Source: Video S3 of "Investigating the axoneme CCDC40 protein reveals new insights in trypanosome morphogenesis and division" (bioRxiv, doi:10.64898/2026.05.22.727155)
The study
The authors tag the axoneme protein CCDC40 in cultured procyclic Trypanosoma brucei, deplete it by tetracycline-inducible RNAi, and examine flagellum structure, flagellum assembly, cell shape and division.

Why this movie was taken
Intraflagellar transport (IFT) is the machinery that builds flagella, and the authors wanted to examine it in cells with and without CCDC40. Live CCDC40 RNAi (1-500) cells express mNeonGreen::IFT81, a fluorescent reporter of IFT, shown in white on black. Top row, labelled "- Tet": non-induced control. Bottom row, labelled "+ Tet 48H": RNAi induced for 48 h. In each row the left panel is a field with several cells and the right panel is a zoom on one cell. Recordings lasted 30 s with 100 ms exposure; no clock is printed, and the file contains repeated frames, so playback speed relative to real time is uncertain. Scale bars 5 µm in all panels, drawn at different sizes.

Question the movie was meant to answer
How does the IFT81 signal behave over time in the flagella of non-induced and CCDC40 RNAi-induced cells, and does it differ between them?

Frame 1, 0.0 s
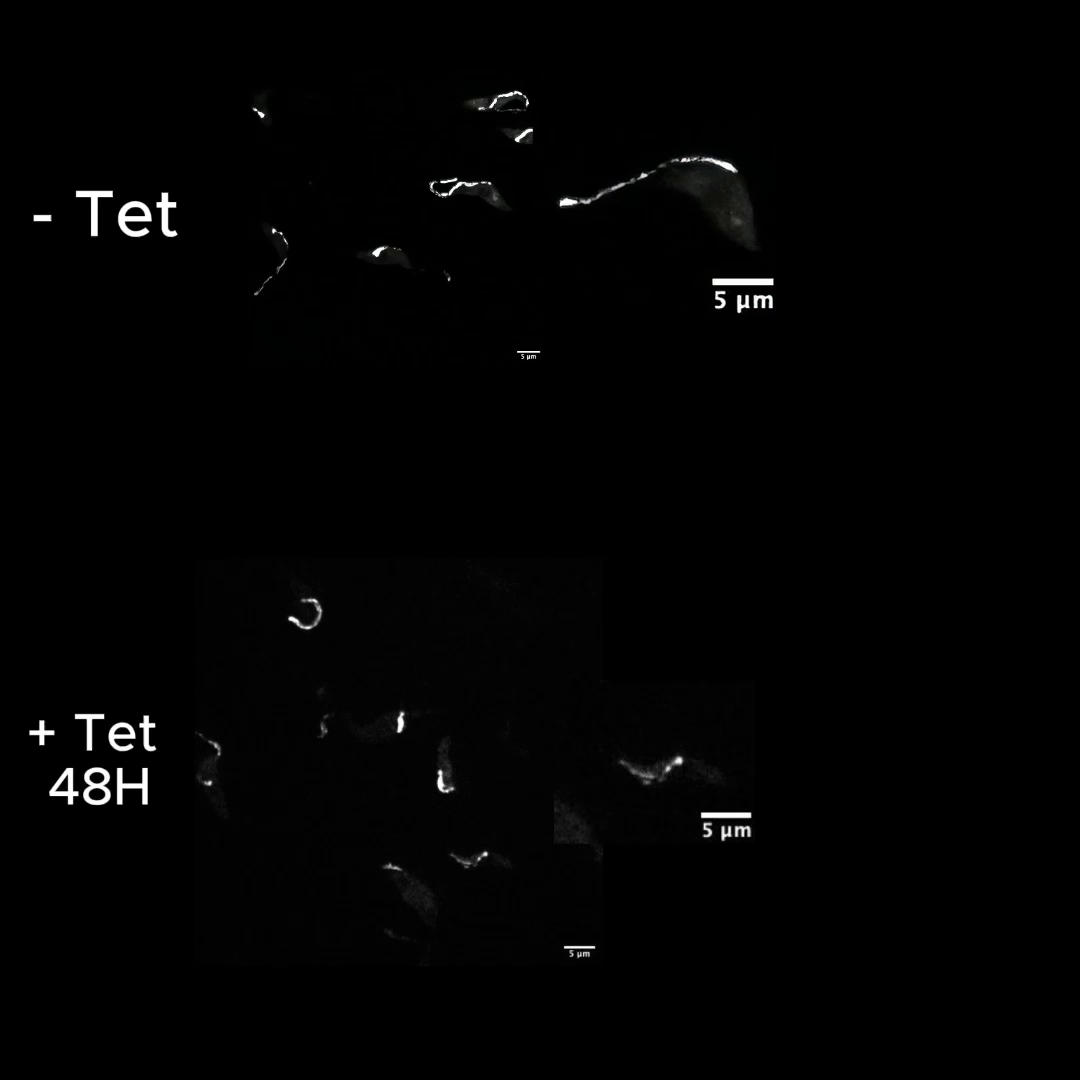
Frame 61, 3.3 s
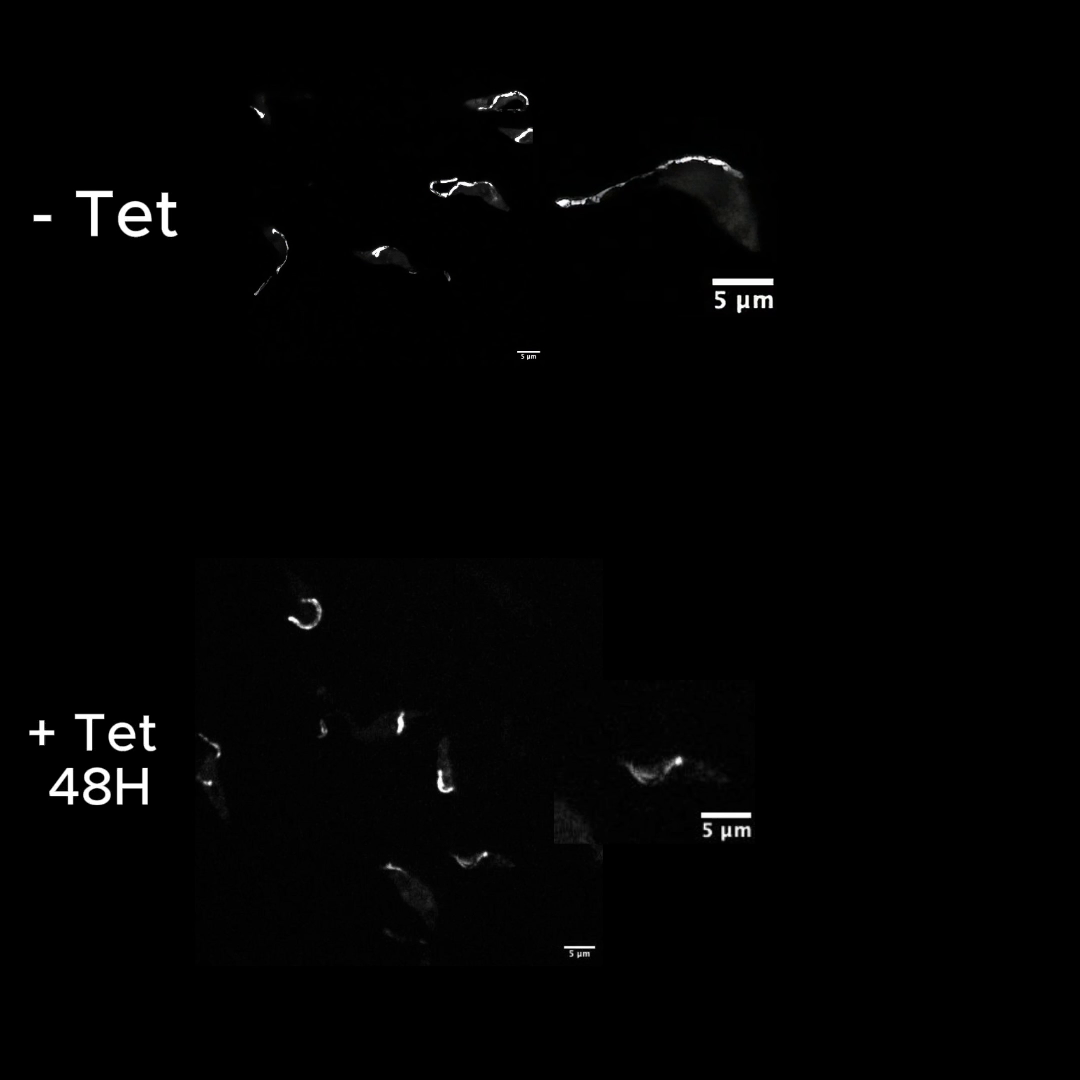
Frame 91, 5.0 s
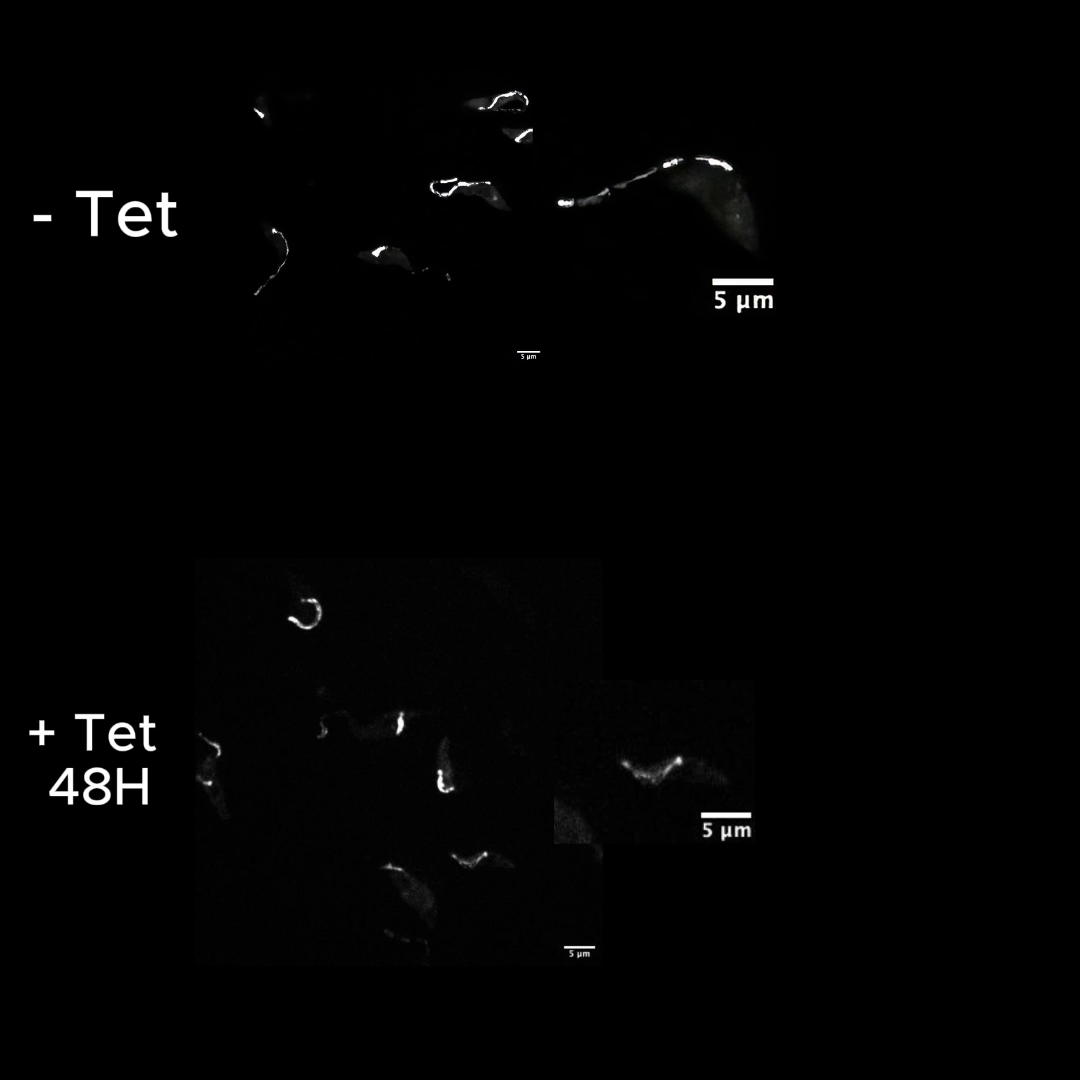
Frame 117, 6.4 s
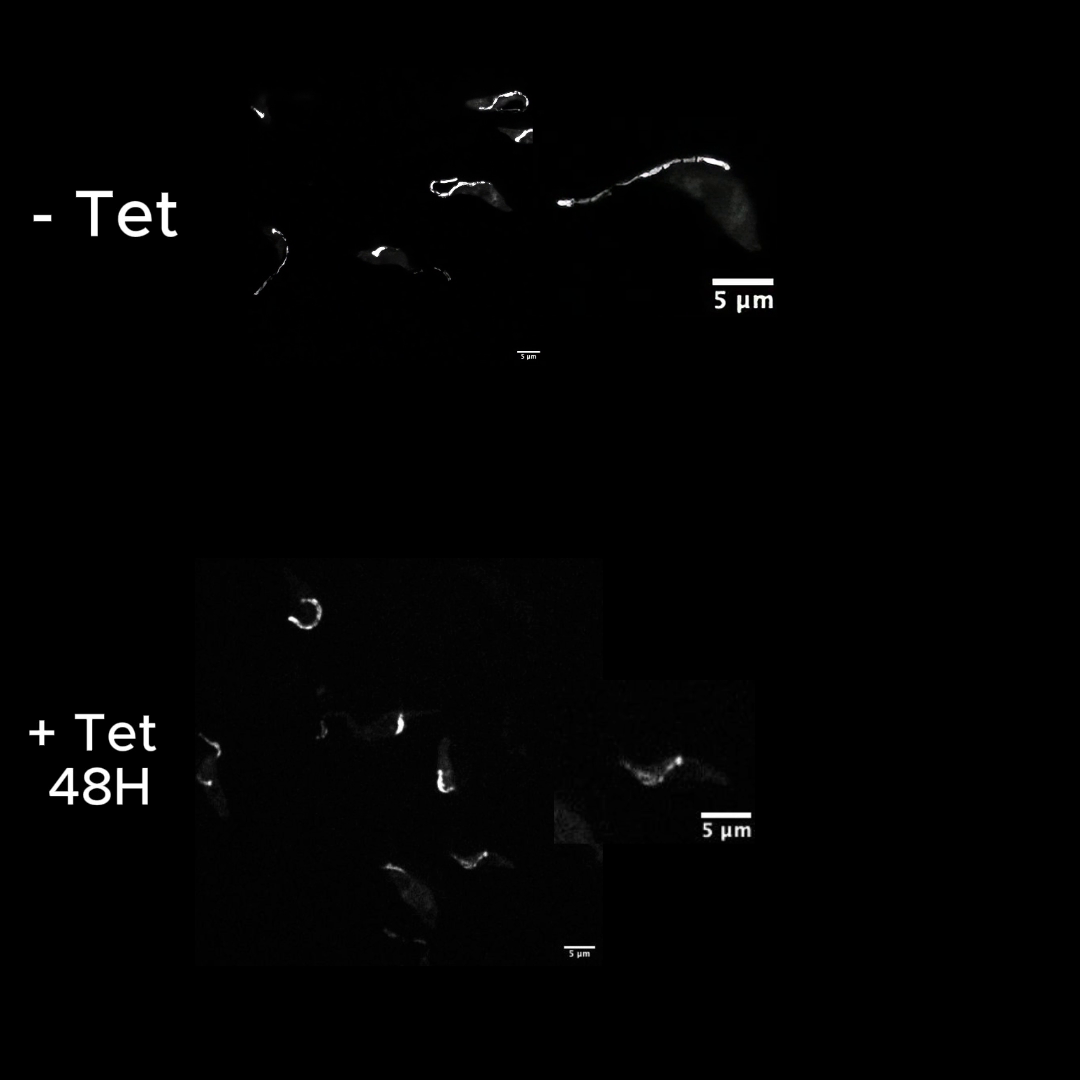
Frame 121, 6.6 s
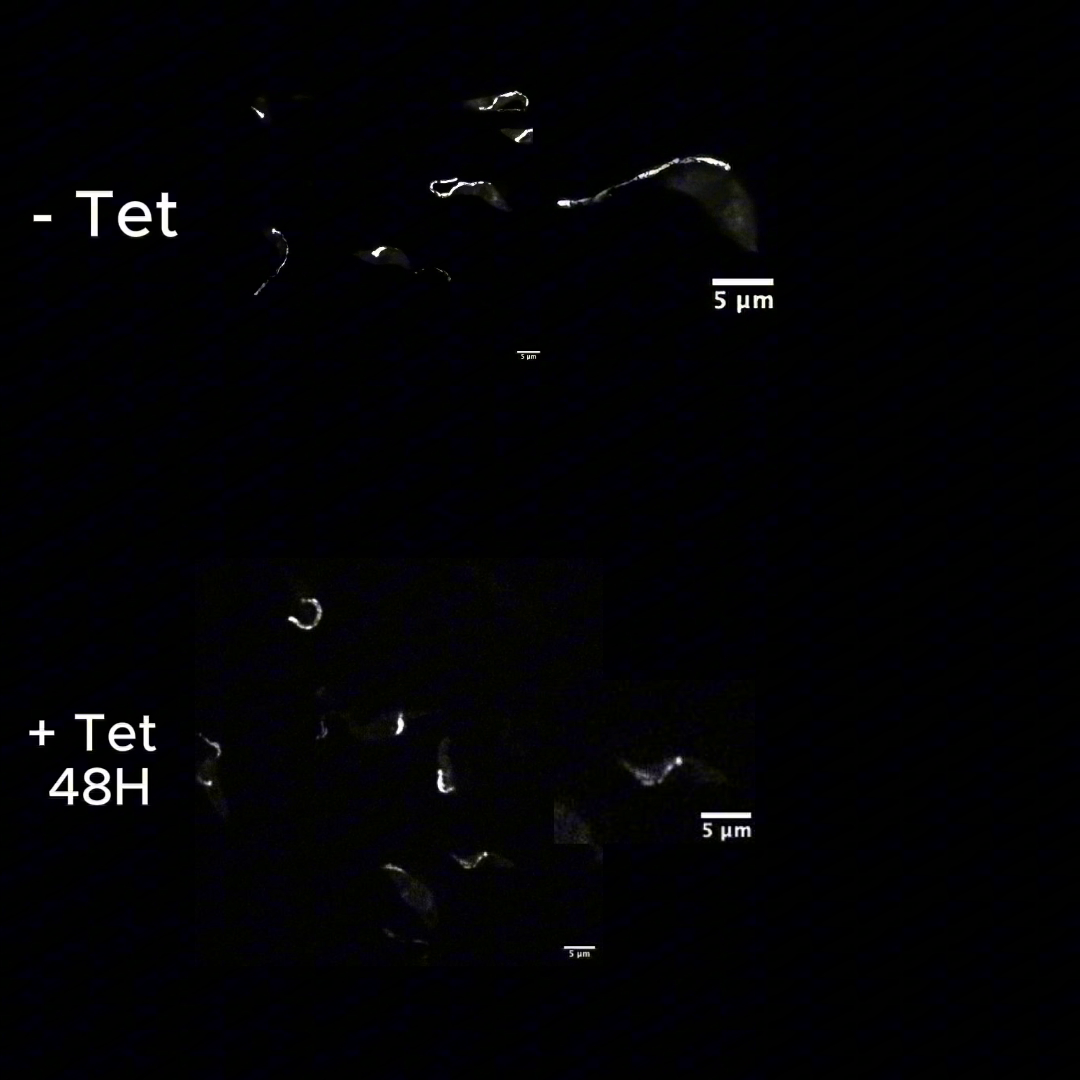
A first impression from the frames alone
Trains keep running on two fixed IFT81 tracks that appear to leave one basal spot. Frames: IFT81 lies on two lines about 0.6 µm apart. Both keep their position for the whole movie, patches move outward along them, and only one persistent bright spot is seen at the body side. Known: CCDC40 belongs to the ruler that positions inter-doublet links, and trypanosome IFT uses only some doublets. Inference: the axoneme may be splayed, with each strand keeping a usable IFT doublet. Trains would then need neither an intact ruler nor a closed nine-fold axoneme. A single base argues mildly against two flagella, but two close bases would not be resolved here.

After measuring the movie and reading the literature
Transport splits into two lines in one flagellum
In one trypanosome lacking an axoneme ruler protein, the flagellar transport signal splits into two lines that rejoin further out; trains clearly run outward along one, movement on the other is much weaker, and a second, attached flagellum is not ruled out.

No marker of axoneme, membrane or basal body was imaged in this cell, and two tests that a single splayed flagellum should ideally pass came out negative: the upper line is not significantly linked to the base or to the distal part. The claim below is therefore about 1 cell and stays partly inferred.

Trypanosomes build flagella with transport trains that run along the axoneme's doublets. CCDC40 is part of the ruler that places the links between doublets. The first reader saw trains on two fixed lines in a depleted cell and suggested a splayed axoneme.

The two lines are real in this cell. They lie 0.66 um apart in 85 of 127 distinct images and in all eight time bins. They leave a shared stretch about 2 um from the base and rejoin by about 4.5 um. Of 8 induced flagella one is clearly doubled and a second is doubtful; none of 4 control flagella is.

Movement is unequal. Trains run outward on the lower line and can be followed from base to tip side. On the upper line outward movement is above chance (p=0.002, but only p=0.04 in the first half) and about five times smaller in moving covariance. Equal traffic would have been detected. Bleed-through does not explain it.

"One basal spot" is not right. A second spot 1.4-1.5 um from the first is there in 116 of 127 images and brightens with time.

The best reading, about 65%, is one short flagellum whose doublets part and come together again. The paper shows separated but unbroken doublets (Fig. 3F,H), Video S1 shows one induced flagellum fanning out, the base is normal, and the 7 um length fits depleted flagella. The serious rival, about 28%, is a new flagellum tethered by its tip to an old one (Figs 2E and S4B; PMC1857822). The second spot and the unlinked upper line favour it. The shared line beyond that spot, and the spot's lead over the lower rather than the upper line, argue against it.

The authors already state the core point about this movie: IFT is visible "even on disrupted microtubules". Their Discussion does not take it further. What is left is the spacing, the rejoining and the unequal movement, in one cell. A basal-body and axoneme marker with separate kymographs in many cells would decide it.

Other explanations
1. Two flagella, the new one's tip joined to the side of the old by the flagella connector, about 28%. For: same eye shape; ordinary in dividing procyclic cells and present in induced cells (Fig. 2E; Fig. S4B; Fig. 5; connector in PMC1857822); the second spot, seen in 116 of 127 images, could be a second IFT pool (this corrects my first draft, which called it late and not constant); upper line not linked to the old base or the distal part. Against: that spot lies on the shared line before the split, and its fluctuations precede the lower line. Not excluded.
2. One looped flagellum, out along one line and back along the other, under 3%: both lines move outward, and neither shows a reverse peak.
3. Artefact of compression, drift or optics, under 3%: fixed, seen in single images and in the separate field copy, absent from controls.
Sub-case of the main reading: the upper line holds mostly stalled or diffusing IFT81 and is not a working track, about 25%.

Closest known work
Nearest: the source preprint: same movie, same claim. Left over: the spacing, the rejoining and the unequal movement on the two lines, in 1 cell.
Nearest other paper opened: PMC11148470, Leishmania. Same: IFT continues in paralysed flagella, with occasional stalls; it cites Bertiaux 2018 for T. brucei IFT being restricted to doublets 3, 4 and 7, 8, 9. Differs: no separated doublets in the passages read.
PMC1857822 (opened): flagella connector geometry, basis of the main rival; no IFT on split axonemes in the passages read.
Bertiaux 2018: the id tried was not in the open collection, not read.
Abstract only: PMC4562644, Chlamydomonas CCDC39/40 mutants, structural loss and flagellar length, no IFT mentioned; PMC11770126, train stoppages on loss of tubulin detyrosination, a different cause.

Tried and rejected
Wrong crop; out of memory; control path beyond 150 px ran onto the scale bar, only 20-125 px used. Bleed-through as the cause of upper movement: rejected. Equal traffic hidden by a bright background: rejected by adding lower-line traffic to scrambled upper data. Upper line linked to base or tip: not shown. Second spot late and inconstant: my first draft's claim, withdrawn. Retrograde traffic: none detected, but sampling is too slow to count. Video S1 spacing not measured, scale-bar detection failed. Slower IFT in induced cells: not claimed, one cell each and an uncertain clock.

